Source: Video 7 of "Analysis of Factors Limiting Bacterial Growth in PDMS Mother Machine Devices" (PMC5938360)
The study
The authors grow E. coli in single-file, dead-end microfluidic channels (a "mother machine") moulded in the elastomer PDMS. They vary channel width and length, and compare cell dimensions and doubling times with those in liquid culture.

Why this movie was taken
It is one of several examples of cells in long channels (100 µm or more); the exact length and width of this one are not stated. The strain, AJ5, carries tagRFP-T in place of leuB, so the cytoplasm is red; the grey image is phase contrast, and the two are overlaid in a single panel. Cells grow at 28°C in M9 medium with glucose and casamino acids, supplied by flow in a main channel at the open end. This channel was probably not coated with bovine serum albumin (BSA), but that is not stated for this file. Only part of the channel is in view; the end at the left is presumably the closed one. The printed clock runs from 0 to 714 min. Scale bar 5 µm.

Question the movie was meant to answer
How do the growth, shape and arrangement of cells in a long dead-end channel behave over about 12 h?

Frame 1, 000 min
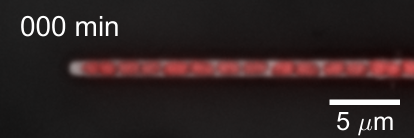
A single file of E. coli fills a dead-end channel barely wider than a cell, and every cell depends on what reaches it from the open end. Flow in the main channel renews the glucose and casamino acids there. Inside, supply is mainly by diffusion past the other cells, which consume nutrients on the way. Rods elongate along their axis and divide at midcell, so each new length of cell must push all the neighbours on its open side outward against wall friction. Two limits may therefore meet deep in a long channel: too little food, and too much mechanical resistance from the file itself.

At the start the cells sit end to end with almost no medium between them, so the file is already tightly packed. They carry cytoplasmic tagRFP-T, which marks the cell bodies but does not itself prove growth. Most cells are short, about 1.4–2 µm each, and some are joined by a faint junction into units of 3–4 µm that may be recently divided pairs. Cells farthest from the closed end look slightly wider than those deep inside and seem to lie a little askew, as if squeezed, though one frame cannot show pressure. The innermost cell stops about 0.9 µm short of the presumed closed end, leaving a fluorescence-free gap, probably medium. Growth cannot be judged from one frame.

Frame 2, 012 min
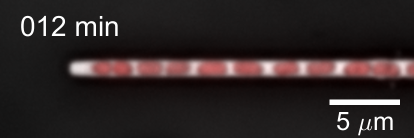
The packed file has suddenly expanded toward the open end, probably because stored growth pressure overcame friction and the column slipped outward. The same cells, matched by order and brightness, moved further the farther they lie from the closed end: about 0.9 µm at the innermost cell's outward junction and nearly 6 µm at the tenth. The stretch they occupy lengthened by about 30%.

Growth cannot explain this. The cell bodies themselves are only about 5% longer, whereas medium-filled gaps have opened between many of them and the space at the closed end has widened to about 1.6 µm; cells that only pushed on each other would not separate. The cells have also narrowed slightly, most clearly at the outer end, as expected if they and the elastic PDMS walls were under compression and have relaxed. Other uncoated long channels from this study show the same abrupt change after a packed phase: gaps open and the file narrows between two frames. Pressure itself is not measured here, and a pulse in the main-channel flow could have triggered the slip.

Fresh or at least less depleted medium has probably been drawn in between the cells, so the release may relieve both squeezing and hunger. Several units that looked two-lobed are now separate cells of about 1.5–2 µm, while the innermost two still touch.

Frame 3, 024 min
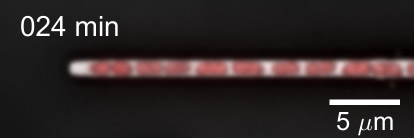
The cells have stopped sliding and are growing into the medium that separates them. Cell centres stay nearly where they were, while the bodies of the well-separated cells have lengthened by roughly a tenth in 12 min and their gaps have narrowed from both sides. That pace would double a cell in about 80–110 min, not far from the 72 min measured for this strain in liquid in the same medium. Cells this deep are therefore neither starved nor held back once there is room to extend, although blur makes the rate approximate.

The innermost cell's pole has moved about 0.15 µm toward the closed end, as expected if a cell with free medium on that side extends into it; its elongation looks somewhat slower than that of cells farther out.

No new division is visible, and the innermost pair still touches. Outward pushing should begin once the gaps close, if growth continues.

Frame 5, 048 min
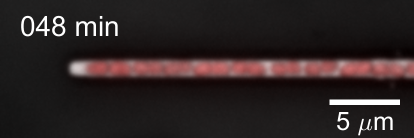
The cells are elongating in place and most of the longer ones have begun to constrict at midcell, so a wave of nearly synchronous divisions is starting. Cells a few places out from the closed end have lengthened by about a fifth in 24 min, a doubling in roughly 90 min, and several show a new shallow cleft at their middle, still faint in some. Their gaps have shrunk from both sides while their centres have barely moved. Each cell inserts new wall along its sides and displaces medium, which must leak past its neighbours.

The innermost cell gains less. Its pole has advanced about 0.25 µm toward the closed end, but its junction with its neighbour has moved about 0.15 µm the same way, so part of the advance is the neighbour growing behind it and pushing it inward.

The cells were probably in similar stages of their cycle, having been packed together and then freed together. With room left between them, no outward push has built up yet.

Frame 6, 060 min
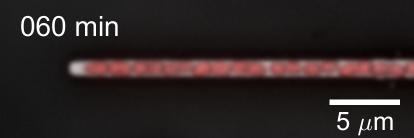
Most cells are dividing: the midcell clefts have deepened in the longer cells along the view, so bodies of about 2.5 µm are becoming pairs of roughly 1.2–1.4 µm. The daughters stay end to end where their mother lay, because confinement keeps them in line. About ten cells in view have become about eighteen segments, with only the innermost two still undivided. Whether each septum has closed cannot be told from a cytoplasmic label, but the clefts lie at the middle of cells that were undivided half an hour ago.

Elongation continues in the remaining medium. The innermost cell's pole has crept roughly 0.1 µm nearer the closed end, leaving about 1.1 µm there, and the gaps between neighbours are a little narrower. Because this free space has not run out, growth can still displace medium without moving neighbours against wall friction, and no coordinated outward push has appeared.

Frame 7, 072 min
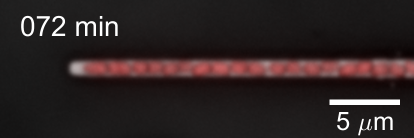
The division wave is nearly complete, and the file is filling its gaps rather than moving outward. The clefts in the longer cells are now mostly as plain as many older cell junctions, leaving neat pairs of daughters, while the innermost two cells have not yet divided.

Growth is fast for most cells but slower at the closed end. Over the hour since the gaps opened, cells a few places out have lengthened by about 40–55% including both daughters, a doubling in roughly 95–120 min, compared with 72 min for this strain in liquid. The innermost cell has gained only about a fifth, equivalent to three to four hours, while its pole crept toward the closed end by about 0.55 µm. Its slower growth could mean poorer supply at the very end, resistance of the medium trapped there, or an intrinsic difference; with one such cell these cannot be separated.

The clearest gaps persist, slightly narrower, so there is still room for growth without pushing.

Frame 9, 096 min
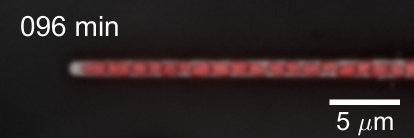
The daughters have nearly used up the space between them, and the cells are beginning to press on each other. Most gaps have almost closed, and some recently divided cells farther out are starting to tilt, their ends riding toward opposite walls. Tilting is what short rods should do when their neighbours leave no more room along the axis but the channel is slightly wider than they are.

The innermost cell's outer pole has advanced about another 0.2 µm, leaving roughly 0.9 µm free. Its junction with its neighbour moved about 0.15 µm the same way, so this step was mostly inward sliding, probably as the cell behind it grew, and only slightly its own extension. The free end is therefore taking up growth from more than the last cell.

No new division is clear beyond the earlier wave. Some cells stand out more strongly in tagRFP-T, but the phase signal has dimmed as the medium between the cells is displaced, so this need not mean more protein.

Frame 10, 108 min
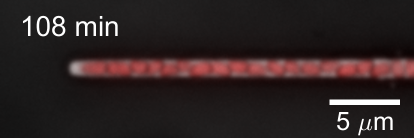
The innermost cell has not moved measurably over these 12 min, while cells farther out are turning more oblique. Its outer pole still stops about 0.9 µm from the closed end. At the pace of the previous interval it should have advanced about 0.1 µm, near the blur limit, so this pause does not show arrest.

Farther out, the boundaries between daughters of the recent divisions lean further, which suggests that growth there is now partly taken up by rotation within the channel width. The cells keep their order, no division is added to the earlier wave, and the outermost cells have shifted outward by at most 0.1 µm. Wall friction on a long column of touching cells probably makes sliding outward harder than tilting.

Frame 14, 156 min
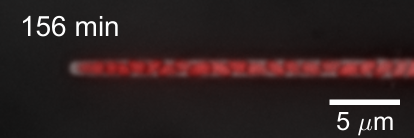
The file is now jammed enough that growth turns into tilting, sideways broadening and a small outward shift. Cells at the outer end of the view moved about 0.2 µm toward the open end by 120 min and now lie at roughly 30° to the channel, and the row there is wider, about 1.1 µm against 0.9 µm near the closed end. Growth pressing on cells that cannot slide easily would produce this, bending the soft PDMS as well as turning the rods. Focus alone should not widen only one end of the file.

At the closed end the innermost cell's pole has advanced about 0.2 µm in 48 min, leaving roughly 0.7 µm free, and its junction followed by about 0.1 µm, so this is part elongation and part sliding. The second cell, which missed the earlier divisions, shows a faint new cleft at its middle, probably the start of its own division.

Growth along the axis is slowing as the gaps vanish. That timing points to mechanical resistance, but cells nearer the supply may also be depleting the glucose and amino acids, and the movie measures neither. The stronger tagRFP-T accompanies a dimmer phase signal, so it does not establish more protein.

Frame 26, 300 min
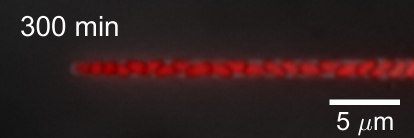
Growth along the channel has nearly stopped, while the outer part of the file keeps broadening. The innermost outer pole has gained only about 0.2 µm in 144 min, with no measurable advance after 240 min. Meanwhile the row of oblique cells at the outer end widened from about 1.1 to 1.2 µm, and the deep cells kept their width of about 0.9 µm. Pressure on a jammed column, with rods turning and the soft walls yielding, explains this uneven broadening; nutrient shortage may add to the stall. About half a micrometre without label remains at the closed end, but part of that is the channel's rounded end and the optical rim, so little usable space may be left.

The second cell has completed the cleft it began earlier, so the first few micrometres now hold segments of about 1 µm, and the innermost cell shows a faint waist. Together with the daughters of the first hour, these short segments come from divisions followed in place with too little regrowth between them.

tagRFP-T is stronger along the whole file while phase signal has faded. In sister channels this balance returns within about one to two frames when the file releases, so it mainly tracks packing rather than protein made. One oblique cell farther out turned briefly denser in phase and tagRFP-T at 192 min, then largely recovered.

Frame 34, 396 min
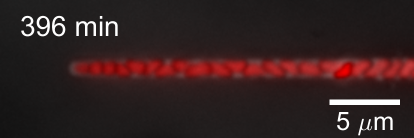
Axial growth at the closed end remains stopped, while one cell farther out abruptly shrinks and condenses and its neighbours close in on it. Between 300 and 312 min this oblique cell became compact, much darker in phase and about 40% stronger in tagRFP-T, and the tagRFP-T rose slightly further by 336 min. In the same 12 min the cells on its open side moved toward it by about 0.15 µm, reaching nearly 0.4 µm by 384 min, and its inner neighbours shifted slightly outward. A file under compression would behave this way, so the column is probably still being pushed from the open side.

Neither a focus shift nor a file-wide response fits, because its neighbours changed little. New synthesis is a poor fit for a rise this fast. Loss of water, which would concentrate both cell mass and reporter, explains the shrinkage, the phase change and the fluorescence together; injury, death or a local squeeze could cause it. The cell standing up partly along the optical axis is an alternative. Without a viability marker, this remains a guess.

The innermost pole has not measurably advanced. The deep cells keep their order and places, and the oblique cells farther out keep their tilt. No division is resolved.

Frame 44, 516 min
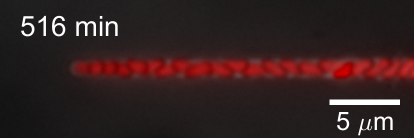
The deep cells remain stopped along the channel axis, and the arrest now looks stable. Over these two hours the innermost pole has not advanced, and the recognisable cells and oblique boundaries farther out, which had closed in on the condensed cell, now hold their places. The short segments near the closed end have neither lengthened nor clearly split again. The file is still broadening slightly sideways, most at the outer end, so pressure on it has probably not eased.

A jam held by wall friction and growth-induced pressure explains this state, and depletion of glucose and amino acids by cells nearer the supply, perhaps with waste such as acetate accumulating, could act together with it; none of these is measured. In sister channels, files that had been packed for hours lengthened again soon after they released, which shows that such an arrest can be reversible, although the release probably also brings in medium. Oxygen shortage is less likely, since PDMS is known to pass gas readily.

The condensed cell keeps its position and most of its excess tagRFP-T, fading slowly while its neighbours hold steady. Its envelope probably still holds in protein, which argues against lysis but does not show that it is alive.

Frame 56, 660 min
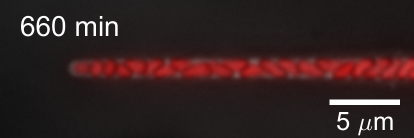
The deep cells remain arrested along the axis: after another 144 min the innermost pole still has not measurably advanced, and the short segments and tilted cells farther out keep their order and places. The file is nevertheless wider than before, from roughly 1.25 to 1.35 µm at the outer end and from about 0.97 to 1.05 µm near the closed end. Part of this step coincides with a change in phase signal around 624 min and may be optical, but the outer part was already widening, as a jammed column under continuing pressure should.

The condensed cell has relaxed. By 600 min it had lost most of its excess tagRFP-T, its phase darkening then faded too, and since then it has matched its neighbours closely, still oblique and in place. Its reporter settled near the level it had before it condensed rather than falling below its neighbours. Slow return of water therefore fits better than leakage through a failing envelope, which would have to stop at that level by chance; a cell lying back down in the channel fits as well. Complete emptying by lysis is excluded.

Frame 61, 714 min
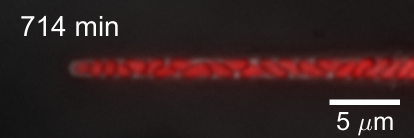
The deep cells end the movie still stopped along the channel. The innermost pole has not measurably advanced, and the short segments and tilted cells keep their places. Over about 12 h the file slipped outward, regrew and divided into the opened space within about two hours, then jammed: cells tilted, the file broadened, most at its outer end, and lengthening ceased. Mechanical resistance fits that order of events best, with nutrient shortage a possible partner that was not measured.

The formerly condensed cell now barely differs from its neighbours. Just on its open-end side, an oblique cell turned clearly darker in phase and about a tenth stronger in tagRFP-T at 696–708 min, then nearly returned to normal by 714 min, with no visible movement or emptying. A rise and fall this quick cannot be synthesis followed by protein breakdown. A brief change in the cell's water content, tilt or depth is more likely. That a neighbour did this reversibly makes death of the first cell less likely too.

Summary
A dead-end channel makes *E. coli* deep inside depend on nutrients diffusing past other cells, while any lengthening must fill free medium or push neighbours outward against friction. Between 0 and 12 min a tightly packed file slipped toward the open end, by up to nearly 6 µm, opening gaps while the cells barely lengthened: probably a sudden release of growth pressure. Cells then grew into the gaps, most at a pace that would double them in about 80–120 min (72 min in liquid culture), the innermost more slowly. From about 48 to 84 min nearly all but the innermost two divided at midcell, turning about ten cells into eighteen segments. As the gaps closed, from about 96 min, the short daughters tilted to roughly 30°, and the outer part of the file broadened from about 0.9 to 1.2 µm by 300 min and nearly 1.4 µm by the end. The innermost pole made no measurable advance after about 240 min. Jamming by friction and pressure fits this order best; nutrient depletion may contribute, and neither was measured. tagRFP-T strengthened as phase signal faded while the file packed, so it does not show growth.

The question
The movie answers well for this deep region. Growth is close to normal for most cells when there is space (12–60 min), slows as the gaps close (72–156 min), and stops along the axis by about 240 min. Arrangement goes from packed, to separated (12 min), to daughters end to end (72 min), to oblique rows (120–714 min). Shape changes too: cells shorten by dividing with little regrowth, and the file widens unevenly, most at the outer end; late widening is partly uncertain because the imaging changed near 624 min. Cells near the open end are out of view. The movie alone cannot separate pressure from supply, since a release both relieves squeezing and draws in medium. Other uncoated long channels in the study show the same abrupt releases followed by regrowth, so the arrest can be reversible.

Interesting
First, the file behaves like a stick-slip column: packed, released, regrown and jammed again. Confidence is fairly high for the release, because gaps opened without growth and sister channels repeat it; that stored pressure drove it is inferred. Pressure-sensitive channel walls, or stiffer and more slippery ones, would test it.

Second, growth was slowest in the innermost cell soon after the release, and the final segments near the closed end were only about 1 µm long. Poor supply, trapped medium and the well-known habit of starving *E. coli* to divide without regrowing (reductive division, PMC4717247) are all possible; confidence in any is low. Changing the medium while holding the file in place would separate supply from squeezing.

Third, one oblique cell abruptly shrank, darkened in phase and gained tagRFP-T between 300 and 312 min while its neighbours closed in, then slowly recovered by about 660 min; a neighbour did something similar but milder at 696–708 min. Reversible water loss under compression is an appealing guess, but a cell turning along the optical axis would look alike. Z-stacks with a membrane dye and a viability marker would help.

